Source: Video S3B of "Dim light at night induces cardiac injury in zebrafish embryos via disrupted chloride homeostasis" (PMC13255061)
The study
The authors expose zebrafish embryos to dim light at night (dLAN: 2.25 lux white light for 6 h of each night, for 72 h from 6 hours post-fertilization), and ask whether and how this affects the heart and circulation. They also test drugs, including the chloride-transport-modulating diuretic bumetanide.

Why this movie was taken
It is the dLAN-exposed member, without bumetanide, of a three-video comparison. The line is Tg(gata1:DsRed), in which erythrocytes carry a red fluorescent protein, so red reports red blood cells. According to the methods, live, unanesthetized fish were held in 1% low-melting-point agarose and filmed by fluorescence microscopy for at least 5 s per region (cardiac region and caudal vein). Single panel, 211 frames; exact age, frame interval and scale are not given, and no clock or scale bar is visible in the frames supplied.

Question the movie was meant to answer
How do red blood cells move through the heart and vessels of a dLAN-exposed fish, and how regular is that movement over time?

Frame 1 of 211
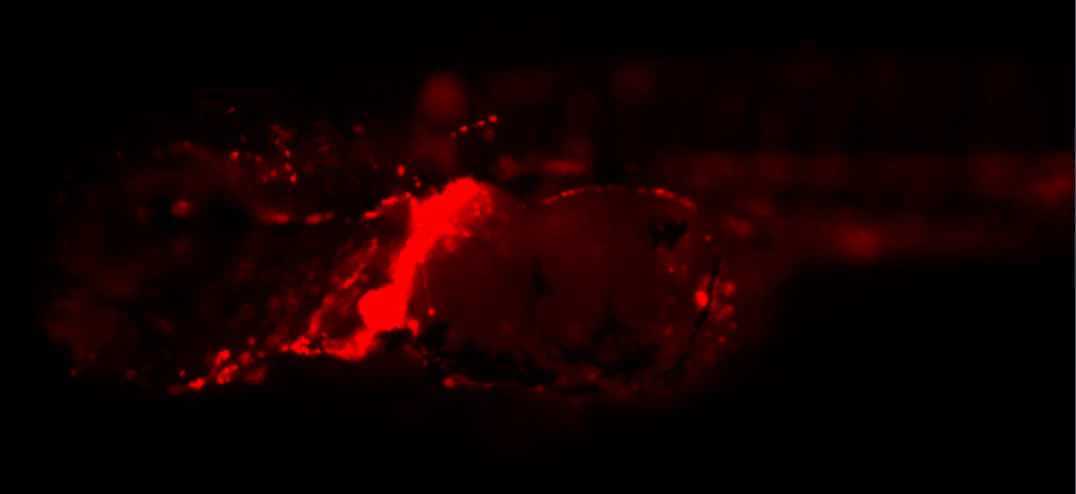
In this zebrafish larva, a two-chambered heart drives a closed circulation, and gata1-driven DsRed labels the erythrocytes, so the heart is visible mainly through the blood it holds. Venous blood from head and trunk normally converges in the common cardinal veins, crosses the front of the yolk to the sinus venosus and enters the atrium. The atrium fills the ventricle, which ejects through the bulbus arteriosus and ventral aorta into the pharyngeal arch arteries. Pacemaker cells at the venous pole set the rhythm, and valves keep flow one-way. The movie asks whether filling and emptying stay regular after dim night light.

Here the return path is packed with erythrocytes: a continuous, saturated column runs down between head and yolk into a rounded pool that is probably the atrium. The narrower, less uniformly filled region ventral to it is probably the ventricle, so the heart may be caught with the atrium full and the ventricle partly emptied. Separate cells and short files lie in the head vessels and pharyngeal region, so blood does reach those vessels. Saturation hides cell number within the pool, and the trunk is out of focus. One frame cannot distinguish normal venous filling from congestion, nor reveal rate, rhythm or flow direction.

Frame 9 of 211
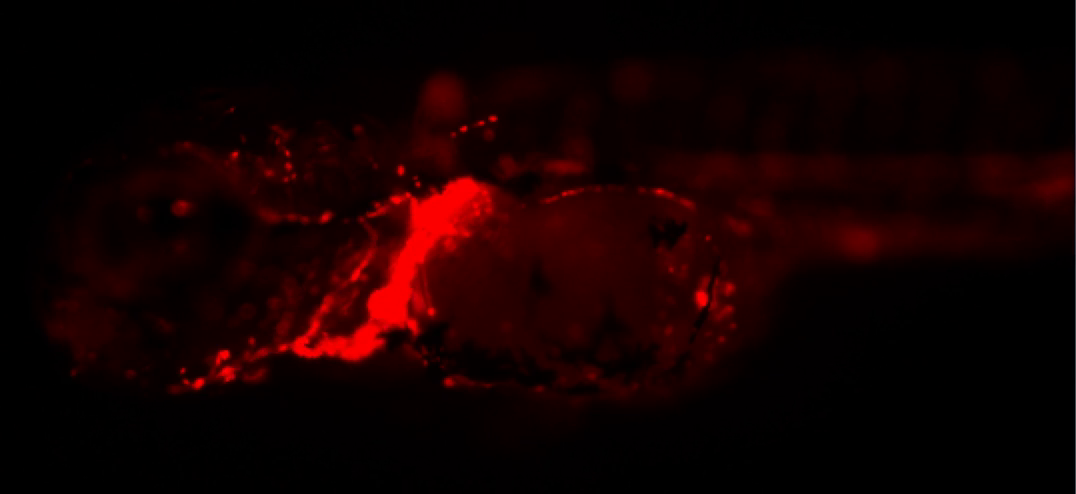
The heart runs through the contraction phase of one beat here, and the order of events confirms the chamber identities. The atrium empties as the ventricle swells, so that by frames 6–7 the atrial pool is small and the ventricle is broad and packed with erythrocytes. This is atrial contraction completing ventricular filling through an open atrioventricular valve. The ventricle begins to narrow by frame 8, and erythrocytes fill the outflow tract, probably the bulbus arteriosus. Arch vessels brighten in step, and a thin angled branch toward the dorsal head vessels newly lights up, as expected of a systolic pulse of cells.

The atrium is already rounding out again while blood sits in the outflow, so it refills from the venous column, which stays full throughout. As the atrium shrinks over frames 5–7, a small pool also brightens beside the column on its yolk side, so some blood may be pushed back into the inflow tract. Filling and ejection are otherwise coordinated in this beat, with blood moving forward through the ventricle.

The ventricle still holds many cells at the end, and saturation prevents estimating stroke volume. Regularity needs further beats.

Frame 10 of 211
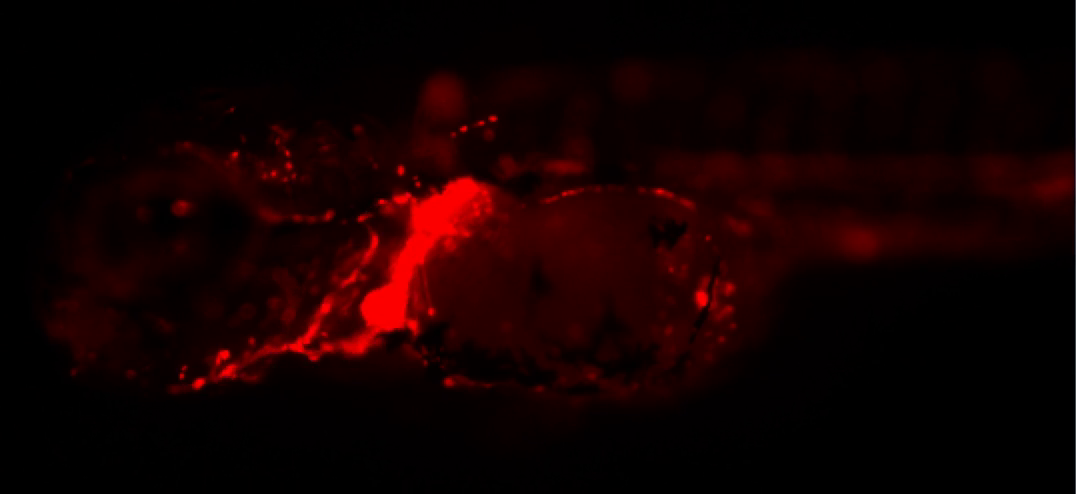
The ventricle is well into ejection here while the atrium continues to fill. The erythrocyte-filled ventricle and outflow tract shrink from a thick, continuous band to a thin, patchy one, although frame 9 repeats the image of frame 8, so this change took about two frame intervals. The cells still in the ventricle at frame 9 were therefore partly blood in transit, not simply a residue left after systole. The outflow end empties most, and its cells move into the arteries: the stream running forward under the jaw becomes more continuous, and the arch branch fills further up around its dorsal bend, toward the vessels that normally feed the dorsal aorta. Elastic recoil of the bulbus probably helps push this blood onward.

The atrium meanwhile bulges further, still joined to the full venous column. Venous pressure, perhaps aided by the ventricle shrinking within the pericardial space, would explain this filling. A closed atrioventricular valve fits the opposite volume changes, but a small backward leak into the saturated atrium would be invisible. A patchy band of cells remains in the ventricle, so ejection may not be over, and one beat does not yet test regularity.

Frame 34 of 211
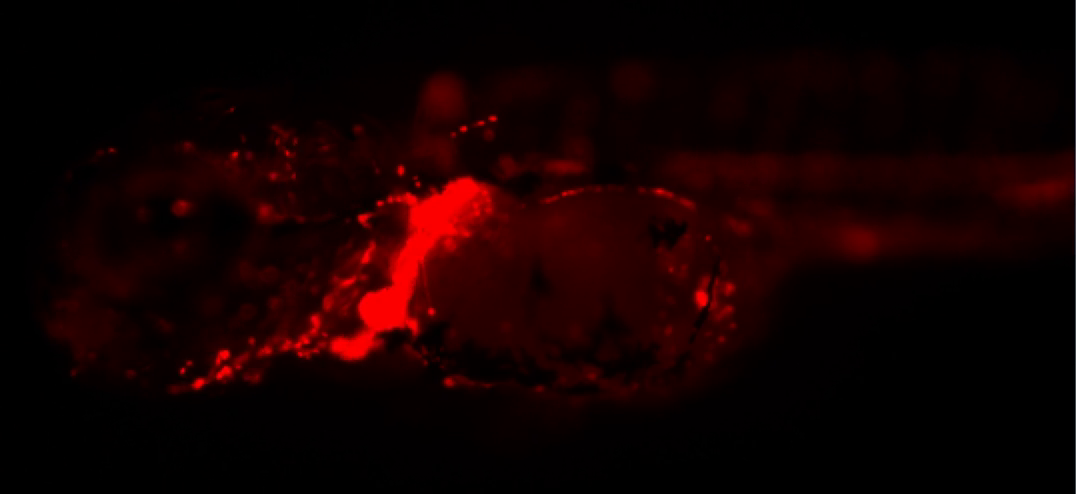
The heart rests in a long diastole here, with its ventricle refilling passively. The ventricle finishes emptying by about frame 13 and stays nearly free of erythrocytes until frame 18. From about frames 20–22, blood enters beside the atrium and spreads gradually toward the outflow, consistent with an open atrioventricular valve and flow down the pressure gradient. The atrium stays distended, probably topped up by the venous column, so it shows none of the abrupt emptying seen earlier.

Forward flow nearly stops in the arch, but not everywhere. The arch stream thins into separate cells by frame 18, then rearranges little, and a cluster at its dorsal end stays almost in place. A hidden beat is therefore unlikely. Erythrocytes under the jaw still creep forward, and blurred patches in the upper trunk vessel, probably the dorsal aorta, drift tailward. Stored arterial pressure, or inflow through other arches, probably keeps this blood moving.

A slow pacemaker, or a pause from delayed firing or blocked conduction, could explain the quiet phase. Only later beats can separate steady slow rhythm from irregularity, or link either to dim night light.

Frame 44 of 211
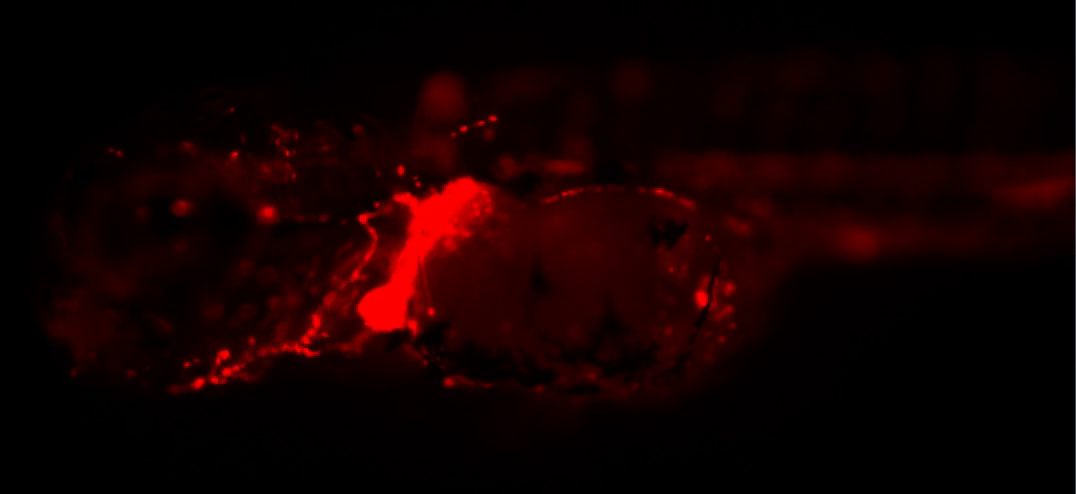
The heart completes a second beat, ending the long diastole with the same sequence as the first. The atrium contracts over frames 34-37, its pool shrinking as the partly filled ventricle swells, so atrial contraction again adds a late boost to passive filling. By frame 39 the ventricle is narrowing and its erythrocytes form a continuous stream through the outflow tract into the arch branch, up to its dorsal bend. By frame 44 the ventricle is nearly empty, the arch stream is breaking into separate cells, and the atrium has refilled from the venous column.

Atrial emptying and ejection each recur about 31 frames after their first-beat counterparts. The ventricle therefore followed the atrium in both beats, with a similar delay. Because the atrium also stayed quiet during the pause, atrioventricular block is an unlikely cause; slow or delayed pacemaker firing fits better. One interval cannot yet show whether the rhythm is regular, and without a frame rate it gives no heart rate.

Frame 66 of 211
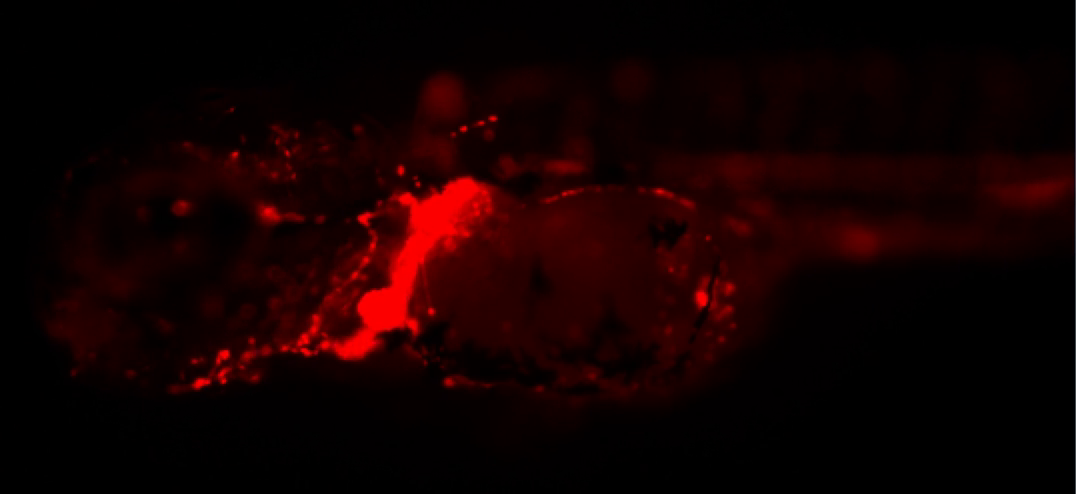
The heart is in its second long diastole, and the ventricle again refills passively without an intervening beat. It is nearly empty at frame 48. Erythrocytes then collect beside the atrium from about frame 51 and build steadily into a dense pool extending toward the outflow by frame 66. The atrium stays distended while this happens, so the venous column probably replaces what it passes on. Refilling starts roughly 30 frames after it did in the previous cycle, so relaxation as well as contraction is repeating on a similar schedule.

The arch stream breaks into separate cells by frames 48–51 and then barely advances, again arguing against a hidden ejection. Flow does not stop everywhere: behind the eye, a file of erythrocytes lengthens slowly toward the cardinal vein from frame 55, probably venous drainage continuing down a small pressure gradient.

If the 31-frame interval holds, atrial contraction is due about now. The atrium's outline has changed slightly at frame 66, too little to call its onset.

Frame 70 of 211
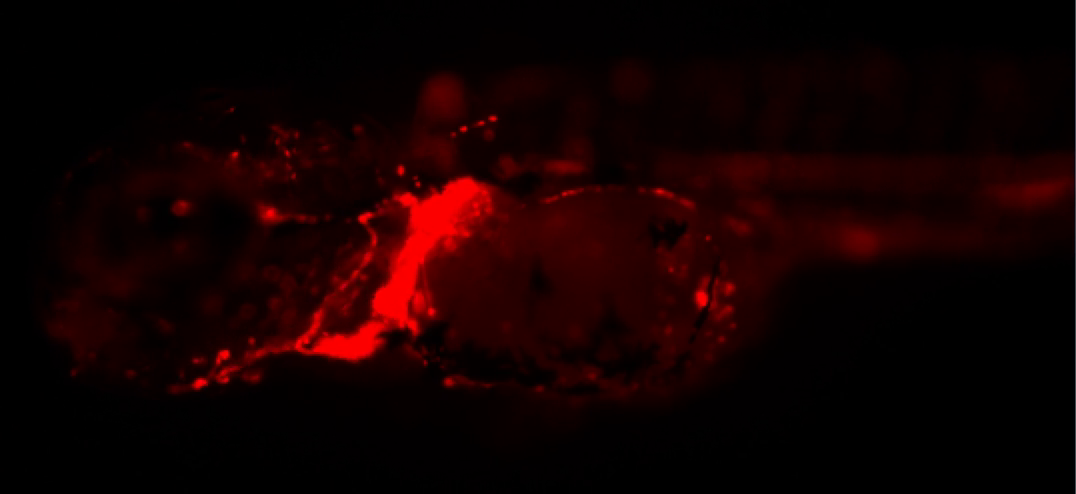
The heart begins its third beat on schedule. Its atrium loses about half of its visible bulge by frame 67 and the rest by frame 69, while the ventricle swells toward the outflow and fills with erythrocytes. By frames 69–70 a nearly cell-free gap separates the chambers, as expected if the atrioventricular canal has emptied and its valve is closing, though the valve itself is unseen.

The ventricle starts ejecting between frames 69 and 70. Almost stationary cells in the arch branch and slowly creeping cells under the jaw merge into continuous streaks, consistent with sudden acceleration, while the ventricle is still largely full.

Ejection again follows the previous one by about 31 frames, so two successive intervals nearly match. This favours a regular slow rhythm over an isolated pause, without showing that dim light caused it.

A pool again brightens beside the venous column, on its yolk side, as the atrium shrinks. This spot was not covered by the column or atrium during diastole, so retreat of the atrium alone would not reveal it. Backflow into the inflow tract is a likely explanation; a blood-filled wall pulled into view is another.

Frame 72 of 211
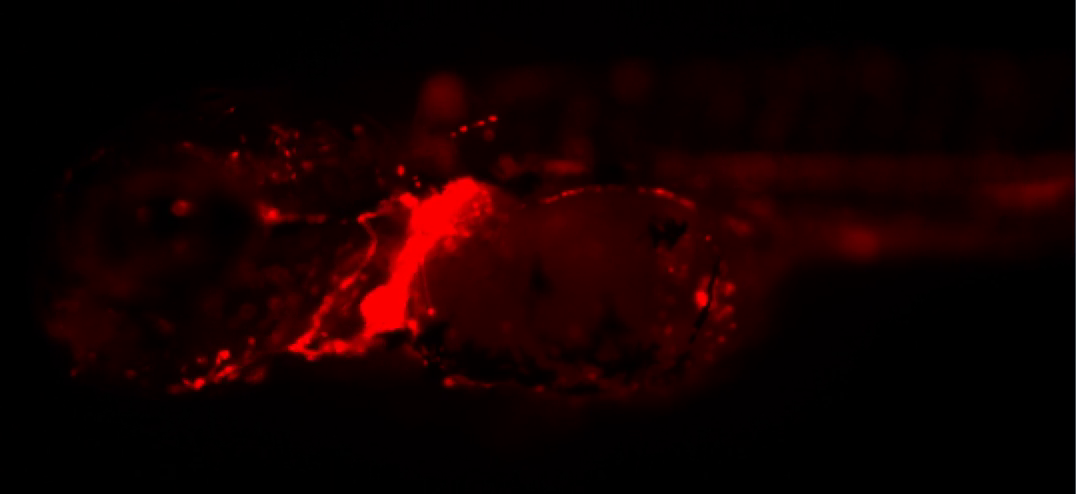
The ventricle empties fast in this third beat. Its dense pool of erythrocytes collapses to a narrow band by frame 71 and a patchy trail by frame 72, while cells gather in the outflow tract at the base of the arch branch. This is probably the bulbus arteriosus holding ejected blood briefly before recoiling.

Forward flow already seems to be fading. The continuous streak under the jaw breaks up by frame 71, and the arch stream becomes clumpy by frame 72.

The atrium relaxes and refills at once, bulging from the full venous column into the gap that had separated the chambers. The renewed contact may simply be overlap; a small leak back through the valve cannot be excluded. The pool on the yolk side of the column fades sharply as the atrium expands, as expected if blood pushed back into the inflow tract by atrial contraction is drawn forward again. Inflow tissue moving back out of view would look similar.

This near-empty ventricle resembles frame 10, 62 frames or two 31-frame cycles earlier, so ejection still keeps the same slow timing.

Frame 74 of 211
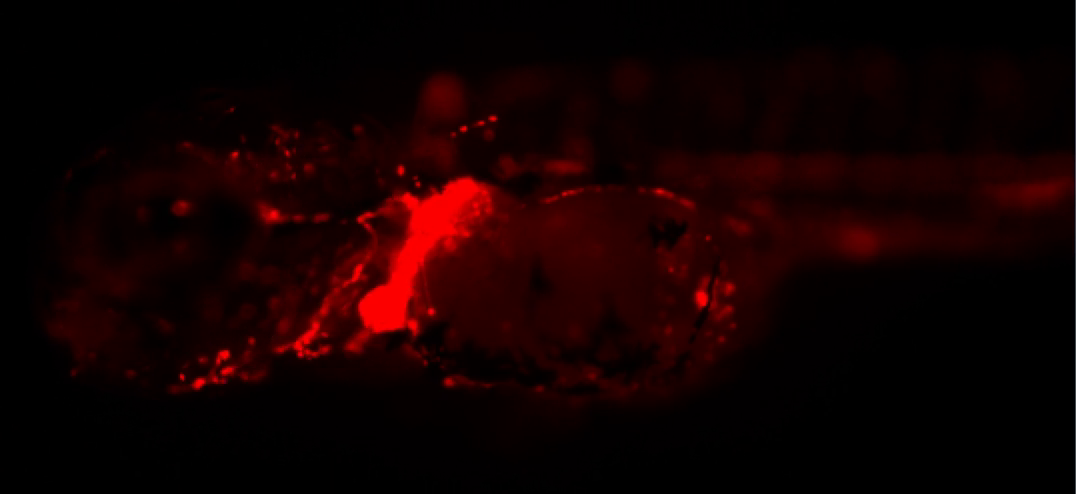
The heart finishes its third ejection and passes into early diastole. The ventricle's remaining trail of erythrocytes breaks up by frame 74, leaving a nearly cell-free middle, a small cluster of separate cells at the outflow end and a faint patch beside the atrium. That patch is probably residual blood, since the trail ran through there at frame 72. It could also be early inflow or a small leak through the atrioventricular valve.

The dense pool at the base of the arch branch also thins, and the arch stream becomes more broken. This fits the bulbus passing its stored cells onward as driving pressure falls. The atrium meanwhile rounds out further from the still-full venous column, so venous return continues after ejection.

Frames 72 and 73 are the same image, and emptying has caught up by frame 74, as it did after the repeated frames 8–9. The repeat thus stands in for a missed image, not a halt in flow, and 31 frames remains a fair measure of the cycle to about one frame.

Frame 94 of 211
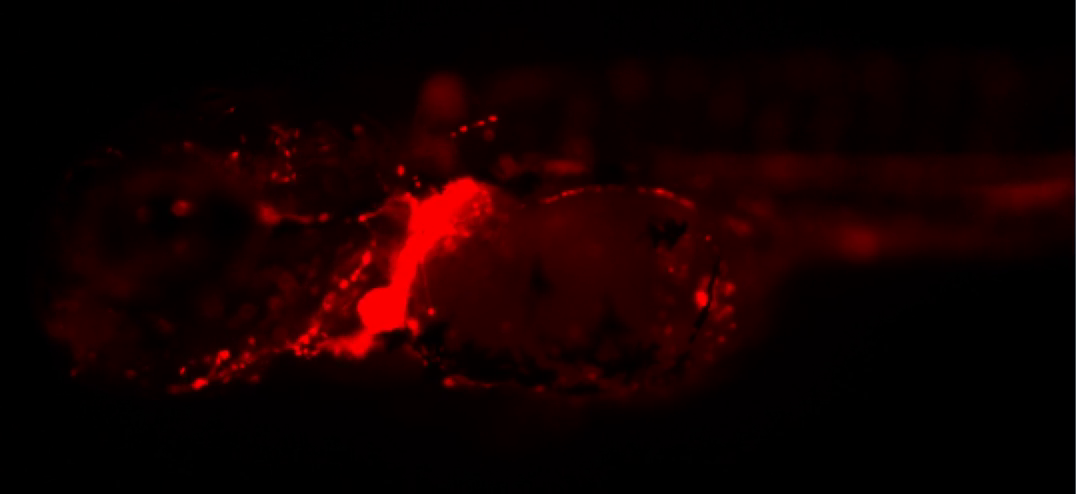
The heart spends this interval in its third long diastole, and the ventricle again refills passively. The faint patch beside the atrium fades by frame 77, so it was probably residual blood rather than the start of sustained inflow. Erythrocytes then gather there from about frames 80–84, and by frame 94 they form a dense pool reaching toward the outflow. The atrium stays distended throughout, consistent with venous blood passing through it across an open atrioventricular valve, before any atrial contraction.

Flow nearly stops in the arch but only slows in other vessels. The dorsal arch bend loses most of its cells, and those just below it hardly move from frame 81 onward, so a hidden beat is unlikely. The stream under the jaw breaks into separate cells by frame 81, yet these keep creeping forward. Patches in the trunk's upper vessel, probably the dorsal aorta, also keep drifting tailward, at roughly a third of their speed during a beat. Stored arterial pressure, or other arches, probably supplies this residual flow.

Refilling begins roughly 30 frames after its counterpart in the previous cycle, so relaxation and filling also keep the slow rhythm. The next atrial contraction would be due around frames 97–98.

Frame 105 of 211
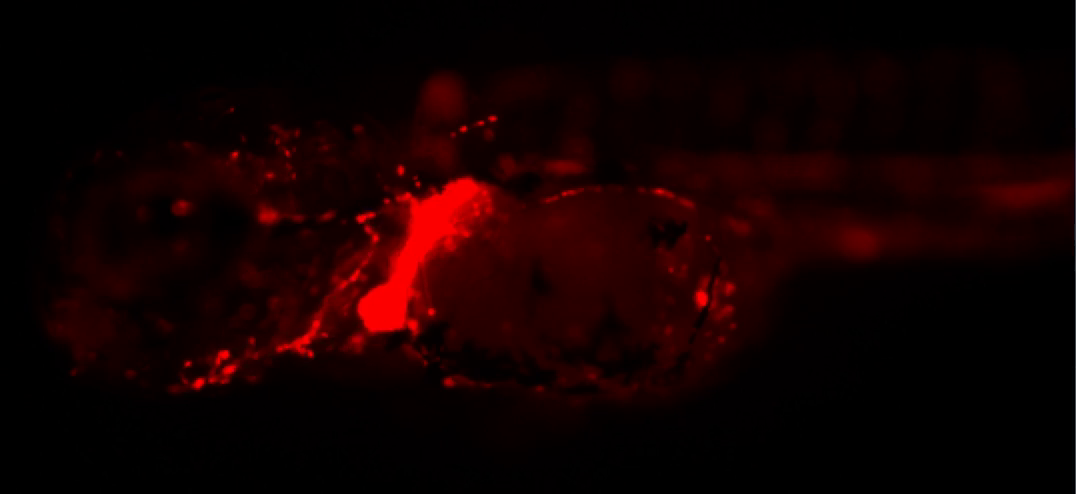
The heart completes its fourth beat with the same atrium-then-ventricle sequence. The atrium is already contracting at frame 96, its pool shrinking as the ventricle swells. By frame 98 the ventricle is packed, with only a thin link between the chambers. Ejection starts between frames 98 and 99: static cells in the arch branch merge into a stream that reaches the dorsal bend by frame 101. The atrium refills as the ventricle narrows. By frame 105 the ventricle holds little more than a faint patch beside the atrium, probably residual blood as in the last beat.

Ejection follows the third by about 29 frames, against about 31 before. Mild pacemaker variability is a likely reason, though the difference is close to the one-frame timing error left by repeated images, so the rhythm remains slow and nearly regular. The short atrioventricular delay is preserved, again arguing against conduction block.

The pool on the yolk side of the venous column reappears at frames 97–98 and fades as the atrium refills. It is therefore tied to atrial contraction. Because the site lies clear of the column in diastole, backflow into the inflow tract fits better than blood merely uncovered by the atrium, but flow direction is not resolved.

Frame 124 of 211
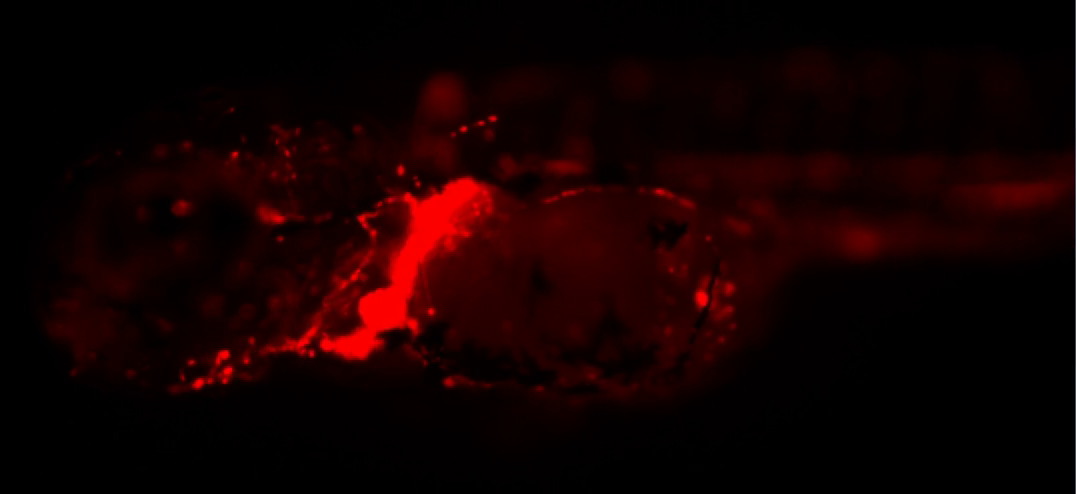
The heart passes through its fourth long diastole, and its atrium has probably begun to contract by frame 124. Only a small patch of erythrocytes lies beside the distended atrium at frames 105–108. Cells then appear toward the outflow from about frames 111–115, and the pool grows gradually through frame 121, consistent with passive ventricular filling. Between frames 121 and 124 the ventricle fills much faster, becoming a dense mass that reaches the outflow, while the atrium becomes slightly smaller. These paired changes fit an early atrial boost more than continued passive filling, although a broad link still joins the chambers.

Ejection has not visibly started. The arch stream broke up early in diastole and its cells then barely shifted, so a hidden beat is unlikely.

Refilling again starts about 30 frames after its counterpart, and this atrial activity comes about 28 frames after the last. The slow rhythm therefore persists, perhaps with slightly shorter cycles, but coarse sampling and uneven frame timing leave that uncertain.

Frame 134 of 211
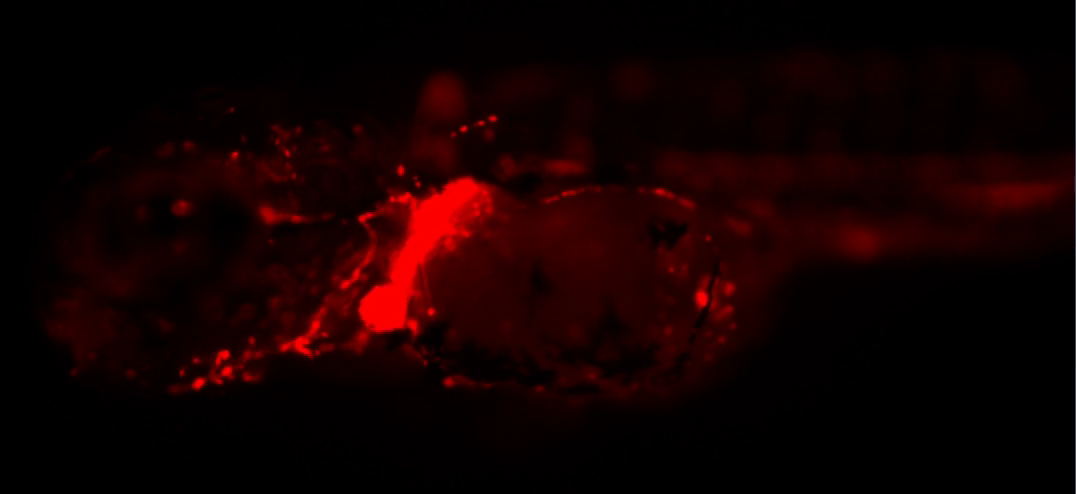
The heart completes its fifth beat, again with atrium before ventricle. The atrium keeps shrinking through frames 126–127 while the ventricle swells and the link between them narrows, confirming that the rapid filling at frame 124 was the start of atrial contraction. Ejection begins between frames 127 and 129: the cells under the jaw merge into a streak and the outflow tract fills. By frame 131 the arch branch carries a smooth stream around its dorsal bend.

The ventricle then empties quickly, leaving a thin trail at frame 132 and a faint patch beside the refilled atrium at frame 134. The jaw streak has already broken up, while cells linger at the outflow and in the arch, consistent with the bulbus still releasing stored blood.

Ejection follows the fourth by roughly 29–30 frames, so cycles of about 29–31 frames now span five beats. This supports a slow, nearly regular pacemaker with no dropped ventricular beats so far; any slight shortening remains within timing uncertainty.

